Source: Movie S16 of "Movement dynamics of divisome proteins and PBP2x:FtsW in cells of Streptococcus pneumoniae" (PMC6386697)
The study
The authors film fluorescently tagged cell division and cell wall (peptidoglycan) synthesis proteins in living Streptococcus pneumoniae, an ovoid bacterium, and compare their behaviour with that of the division protein FtsZ.

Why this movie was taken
It follows individual molecules of bPBP2x, a transpeptidase used in septal peptidoglycan synthesis. The bacteria are unencapsulated and express bPBP2x fused to a HaloTag (HT-bPBP2x), labelled with a very low amount of the red dye ligand JF549 (120 pM) so that only a few molecules are seen. No drug treatment is described for this movie. Imaging is single-molecule TIRF, which shows only a thin layer next to the coverslip. Red: HT-bPBP2x. Blue: bright-field outlines of cells, which appear black inside. The paper also uses a strain with FtsZ-sfGFP (green); no green is seen in the first and last frames, so the exact strain is unsure. Single panel, one frame per second, clock 0 to 180 s. Scale bar 1 µm.

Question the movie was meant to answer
Where do single bPBP2x molecules appear in the cells, do they move, and if so how?

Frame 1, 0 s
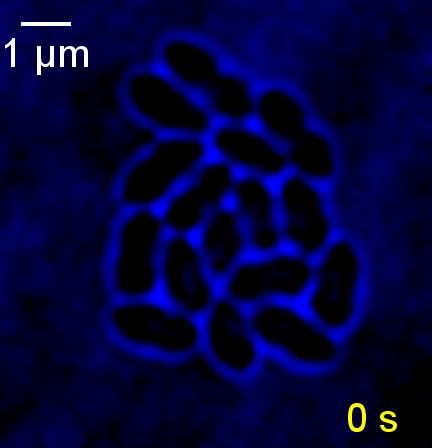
These are unencapsulated *Streptococcus pneumoniae*, ovoid bacteria that build new wall mainly in a zone at midcell. There, FtsZ filaments on the inner face of the membrane organise the division machinery. bPBP2x is anchored by one membrane-spanning segment, with its catalytic domain outside the membrane, where it crosslinks the peptide side chains of peptidoglycan strands polymerised by its partner FtsW, so the septum can close inward. In other bacteria, septal synthases have been seen to follow treadmilling FtsZ or to be propelled by wall synthesis itself. Tracking single HT-bPBP2x molecules asks whether the enzyme stays put, diffuses or travels in a directed way around the septum, and its speed can then be compared with that of FtsZ.

The colony appears to be growing and dividing out of step. Most cells are elongated ovoids with little or no waist, while a few near the colony's upper edge are pinched into two lobes, as expected late in division. No distinct HT-bPBP2x molecule is visible yet. That does not mean the septa lack the enzyme: only a tiny fraction carries JF549, and TIRF reaches only the side of each cell facing the coverslip, so a labelled molecule elsewhere on the circumference would be missed.

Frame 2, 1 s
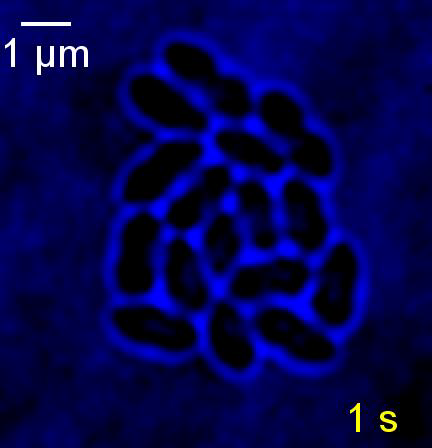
The division machinery still gives no distinct HT-bPBP2x signal, and the cells hold their size and arrangement. One second is far too short for visible growth, since pneumococci typically take around half an hour or more to double.

One small ovoid in the colony's interior now shows a clear division between two lobes at midcell, where it looked only slightly waisted before. Septal wall synthesis could not close a septum this quickly, so this cell was probably already constricting and a slight change in bright-field focus or contrast made the site plainer. This adds to the earlier note: late-dividing cells are probably not confined to the colony's upper edge.

The absence of labelled molecules for a second frame fits sparse labelling and says nothing yet about whether bPBP2x moves. The interior cell's midcell is one place where a molecule engaged in septal crosslinking might be expected to appear.

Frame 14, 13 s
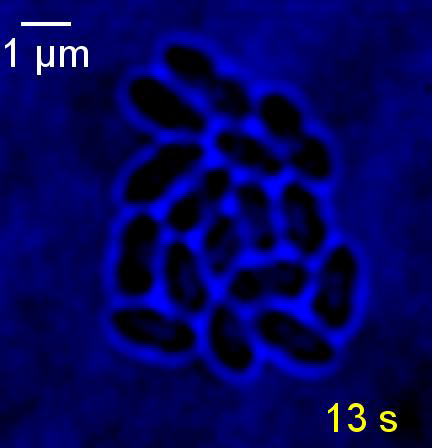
The septal machinery still shows no distinct HT-bPBP2x molecule through these 12 s, so the movie cannot yet say whether the enzyme is still or moving. A longer absence remains compatible with active septa. In other bacteria, septal synthases move at roughly ten to a few tens of nanometres per second. At such speeds, a labelled molecule on the far side of a septum less than a micrometre wide could take most of a minute or longer to come round to the coverslip side. A bPBP2x molecule diffusing freely in the membrane might also go unseen, its signal smeared out during each exposure.

The cells neither grow nor divide measurably. The small interior ovoid's lobes look more separate at 13 s, and a few other cells look slightly paler near midcell. Because the contrast inside cells shifts in many places at once, focus is a likelier cause than constriction, which normally takes many minutes.

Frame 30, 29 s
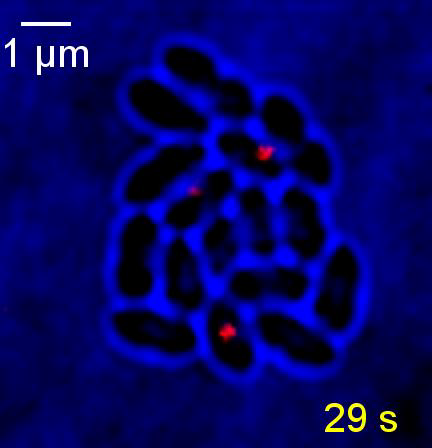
BPBP2x is now caught behaving in two ways, travelling at a division site and probably diffusing. In the ovoid at the colony's lower edge, HT-bPBP2x emerges faintly at one flank of midcell at 18 s, then shifts the same way across the cell's width by roughly 0.25 µm by 29 s, while the cell itself moves only about 0.02 µm. That is a little over 20 nm/s, in the range of septal synthases elsewhere and far slower than free membrane diffusion. The molecule is probably held in a synthesis complex with FtsW as it follows the circumference, brightening as expected if it came round into the TIRF layer. One short track cannot show whether FtsZ treadmilling or wall synthesis drives it.

In an upper ovoid, HT-bPBP2x shows at one place at 21 s, about 0.5 µm away at 22 s, then at other places at 27 and 29 s with blank seconds between. If this is one molecule, it is diffusing in the membrane outside a synthesis complex. From 26-27 s another signal sits beside the small interior ovoid's constriction, though the neighbouring cell could own it.

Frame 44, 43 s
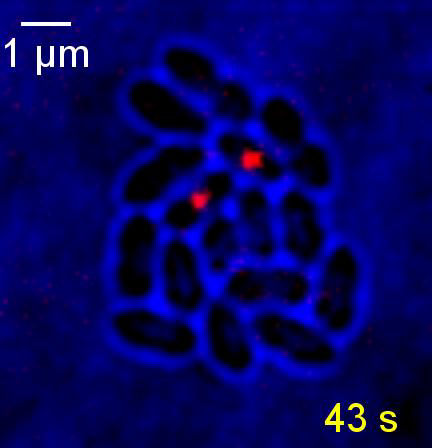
BPBP2x now travels around a second septum, the small interior ovoid's. The molecule beside this cell's constriction shifts steadily inward, across the cell rather than along it, covering a little under 0.2 µm in 14 s and brightening at first. Its path along the constriction makes this ovoid the likely owner rather than the neighbour. The projected speed, about 12 nm/s, may underestimate the true one, because motion around a curved flank is foreshortened. Sustained one-way travel suggests that the enzyme is held in a synthesis complex rather than diffusing.

In the lower ovoid, the HT-bPBP2x molecule moves nearly 0.2 µm farther toward one flank by 34 s, then advances no further. It disappears between 38 and 39 s while still bright. A complex carried out of the TIRF layer at this speed would dim over several seconds, so bleaching, a dark state or release into fast diffusion is likelier than rotation out of view.

The upper ovoid's signal shifts by 0.1-0.2 µm per second until 31 s, is mostly lost for about ten seconds, and is bright at midcell by 43 s, as expected for a diffusing molecule. From 41 s a faint molecule also emerges at one midcell flank of the ovoid at the colony's right edge.

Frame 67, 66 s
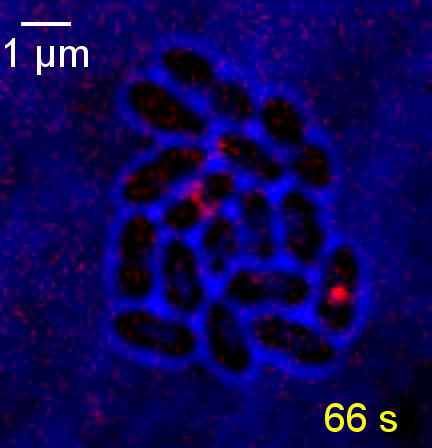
BPBP2x now appears to cross a third division site. In the right-edge ovoid, the molecule at the midcell flank brightens almost in place until 50 s, then moves about 0.25 µm toward and just past the cell's midline by 66 s, about 17 nm/s in projection. Little projected motion at the flank and faster motion near the midline is what travel around a ring looks like from the side.

The small interior ovoid's molecule keeps its direction, covering another 0.2 µm or so at a steady 10 nm/s. It dims from about 58 s near the opposite flank while the right-edge molecule stays bright, so the dimming is local and fits passage out of the TIRF layer. A second signal appears by 60 s on the flank where the first began and stays within about 0.1 µm. One septum can therefore probably hold several bPBP2x molecules.

The upper ovoid's HT-bPBP2x jumps 0.2-0.4 µm between successive seconds from 44 to 46 s, and keeps reappearing at other places, including the opposite end of the cell by 56 s and the middle at 64 s. That is too fast and too irregular for septal travel, so one or more bPBP2x molecules are probably diffusing through this cell's membrane, outside active complexes.

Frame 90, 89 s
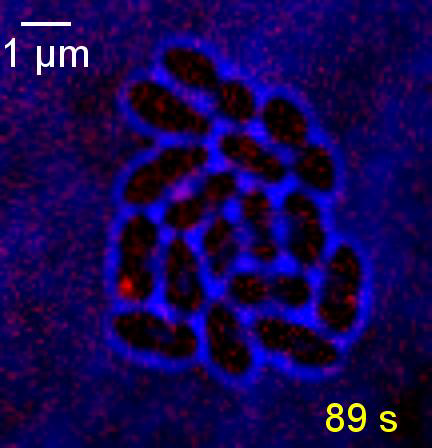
BPBP2x in the right-edge ovoid now completes its pass across the division site. The molecule moves on toward the opposite flank, about 0.2 µm in 23 s, and dims steadily as it nears it, as expected if it is leaving the TIRF layer. Its projected speed falls from about 17 nm/s near the midline to 9 nm/s, without reversal. That slowing is what a circular path predicts: the whole pass fits one steady speed of about 15 nm/s around a ring roughly 0.5 µm wide. This is strong evidence for processive travel in a synthesis complex.

The left-edge ovoid gains a molecule at 80 s, well away from midcell, and its position wanders by only about 20 nm through 89 s. It is probably anchored, perhaps at a future daughter's division site, where pneumococci assemble new machinery, although travel at a foreshortened flank is not excluded.

The small interior ovoid's first molecule fades at the far flank by about 76 s. From 80 to 82 s a bright signal jumps 0.3-0.4 µm each second within this cell, and others flash at 86 and 89 s, so bPBP2x probably also diffuses here. This ovoid's lobes look less separate again, supporting focus over constriction.

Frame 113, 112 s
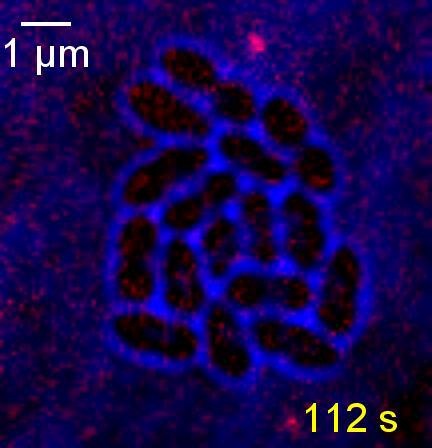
BPBP2x in the small interior ovoid now moves through the cell in a pattern unlike the earlier septal tracks. HT-bPBP2x shows near this cell's outer pole at 97 s and jumps about 0.3 µm in each of the next two seconds. After a gap it lies near the constriction at 103 s, about 0.45 µm away in the outer lobe at 104 s, and another 0.2 µm on at 105 s; it is seen again beside the constriction at 108 s and is gone by 112 s. If each run is one molecule, it covers several hundred nanometres per second and partly along the cell's length. That is more than ten times faster than the septal travel, so it was probably diffusing in the membrane, outside an active synthesis complex. Separate molecules appearing briefly are less likely for such runs of successive frames but not excluded.

The right-edge ovoid's molecule keeps dimming and is lost at the flank by about 97 s, fitting its exit. The left-edge ovoid's molecule disappears by 91 s without having moved, as expected of bleaching, after about ten seconds in place.

By 112 s, a bright signal outside the colony, perhaps dye on the glass, warns that an isolated flash need not be bPBP2x.

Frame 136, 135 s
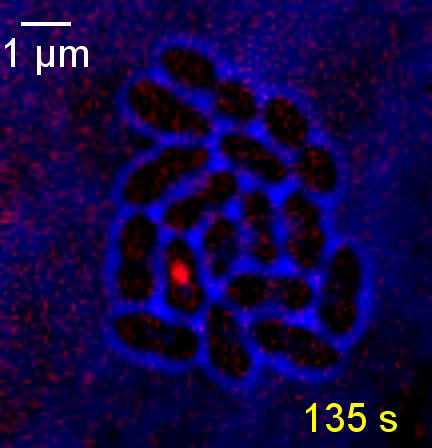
BPBP2x now appears in two interior cells, and neither shows the steady crossing seen earlier. In the small two-lobed interior ovoid, HT-bPBP2x shows at the flank of the constriction in most seconds from 123 to 131 s, within about 0.2 µm, and is gone by 135 s. It does not simply hold its place: at 128 s the flank is dark and a bright signal lies about 0.4 µm away toward the other lobe, and the next second a signal is back at the flank. One molecule making this excursion would be diffusing, perhaps lingering at the division site without settling into a synthesis complex. Two molecules, one of them in the curved ovoid alongside, could give the same sequence.

In the ovoid just below, HT-bPBP2x shows for single seconds at 119, 126 and 130 s, at different places along the cell, before a bright signal appears near midcell at 135 s. Septal travel could not link such scattered positions without being seen in between. bPBP2x is therefore probably diffusing through this cell's membrane and in and out of view, although several molecules are possible, and the midcell signal need not mark capture by the septum.

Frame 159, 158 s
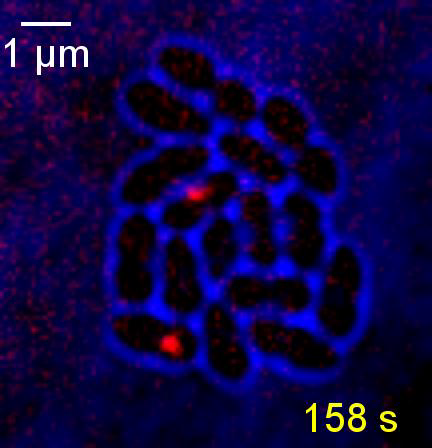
BPBP2x now shows three contrasting behaviours. In the ovoid lit at midcell at 135 s, HT-bPBP2x lies about 0.5 µm away toward one pole a second later. It is near that end at 137 s, in the opposite half at 140 s, smeared near midcell at 143-144 s and toward the first end again at 150 s. This fits a molecule diffusing along the membrane and in and out of the TIRF layer, though separate molecules remain possible.

In the two-lobed interior ovoid, a molecule emerges faintly at the flank of the constriction by 141 s, brightens by 150 s and advances only about 0.15 µm inward by 158 s, some 9 nm/s in projection. It is probably held in a synthesis complex and coming round the foreshortened flank, starting where this septum's first molecule started.

In the ovoid at the colony's lower-left corner, a bright signal appears at 148 s roughly 0.3 µm from midcell, goes dark at 154-155 s and returns to the same place from 156 s. JF549 blinking on an anchored molecule explains this better than chance, since it reappears within a few tens of nanometres.

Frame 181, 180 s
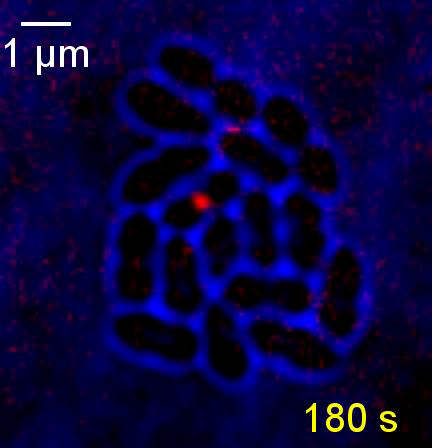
BPBP2x in the two-lobed interior ovoid now moves across the division site. The molecule travels from the flank to near the middle of the constriction, about 0.2 µm in 22 s and almost wholly across the cell's width, on the same line and in the same direction as this septum's first molecule. Most of the shift occurs by 169 s, at roughly 16 nm/s in projection; progress then slows to 2-3 nm/s. Foreshortening should be least near the middle of the septum, so it cannot explain this slowing, which may be a pause in synthesis.

In the lower-left corner ovoid, HT-bPBP2x keeps its place about 0.3 µm from midcell, with a scatter of only about 20 nm, until it dims sharply at 169 s and is lost. This is an anchored molecule that probably bleached, possibly at a future daughter's division site. From 175 s another signal stays near the end of the upper ovoid nearest its two-lobed neighbour.

Across the movie, slow one-way septal travel recurs alongside static and probably diffusing molecules. Meanwhile most cells have lengthened by a few per cent since about 45 s, as active growth would give, although focus changes may contribute. Without FtsZ signal or drug treatment, what drives the travel remains open.

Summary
BPBP2x crosslinks new peptidoglycan at the septum beside its polymerase partner FtsW, so sparsely labelled molecules show how synthesis complexes behave. No distinct molecule appears before 18 s. From 18 to 34 s, HT-bPBP2x crosses midcell of the lower-edge ovoid at about 25 nm/s, halts, and vanishes abruptly at 39 s. Another follows the constriction of a two-lobed interior cell from about 27 to 74 s, covering 0.5 µm at a steady 11 nm/s. A third crosses the right-edge ovoid between 41 and about 96 s. From 141 to 180 s, a molecule again moves from the same flank toward the middle of the two-lobed cell's constriction. Other molecules behave differently. Two hold still away from midcell (80-90 and 148-169 s). Signals in the upper ovoid (21-72 s), the two-lobed cell (80-111 s, perhaps to 131 s) and the ovoid below it (119-150 s) jump by up to half a micrometre within a second, so bPBP2x is probably diffusing there. The packed cells spread apart by 1-2% after 45 s and lengthen slightly, about what growth would give, though focus may contribute; their changing waists probably reflect focus.

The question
The movie answers much of it. Single bPBP2x molecules appear at division sites, at off-centre positions and elsewhere over the cell. They show three behaviours: slow one-way travel across the cell's width, at roughly 10-25 nm/s in projection; standing still; and fast, irregular hopping. The clearest directed cases are the two-lobed cell (27-74 s) and the right-edge ovoid. The latter's speed and brightness rise toward the midline and fall beyond it, as expected of steady travel at about 15 nm/s around a ring some 0.5 µm wide. Later work on pneumococcal PBP2x likewise found about 20 nm/s at the division site, slower than FtsZ treadmilling at about 30 nm/s, plus diffusion along the membrane (PMC12214887). With few tracks, no FtsZ signal and no drug, this movie cannot say what drives the motion.

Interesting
First, the two-lobed cell's septum carries bPBP2x from the same flank along the same line in both episodes. Its complexes might share a direction, set perhaps by existing glycan or filament orientation. Confidence is low: PBP2x movement is reported as bidirectional in this species (PMC12214887), and chance easily explains two tracks. Tracking many molecules per ring in vertically trapped cells would test it.

Second, the later molecule at this septum slows from about 16 to 2-3 nm/s after 169 s, near the middle of the constriction, where foreshortening should be least. Synthesis might pause when substrate or a strand end is reached. Confidence is moderate that the slowing is real, since anchored molecules show drift of only about 1 nm/s, but low for the cause. Full-ring tracking, with lipid II supply altered, would help.

Third, molecules remain off midcell in the left-edge (80-90 s) and lower-left corner (148-169 s) ovoids, scattering by only about 20 nm. They might be bound at future daughter division sites, to which PBP2x relocates late in the cell cycle (PMC12214887), before synthesis starts. Confidence is low to moderate, since anchoring elsewhere is possible. Imaging with MapZ or FtsZ, plus a pulse of fluorescent D-amino acid, would test this.

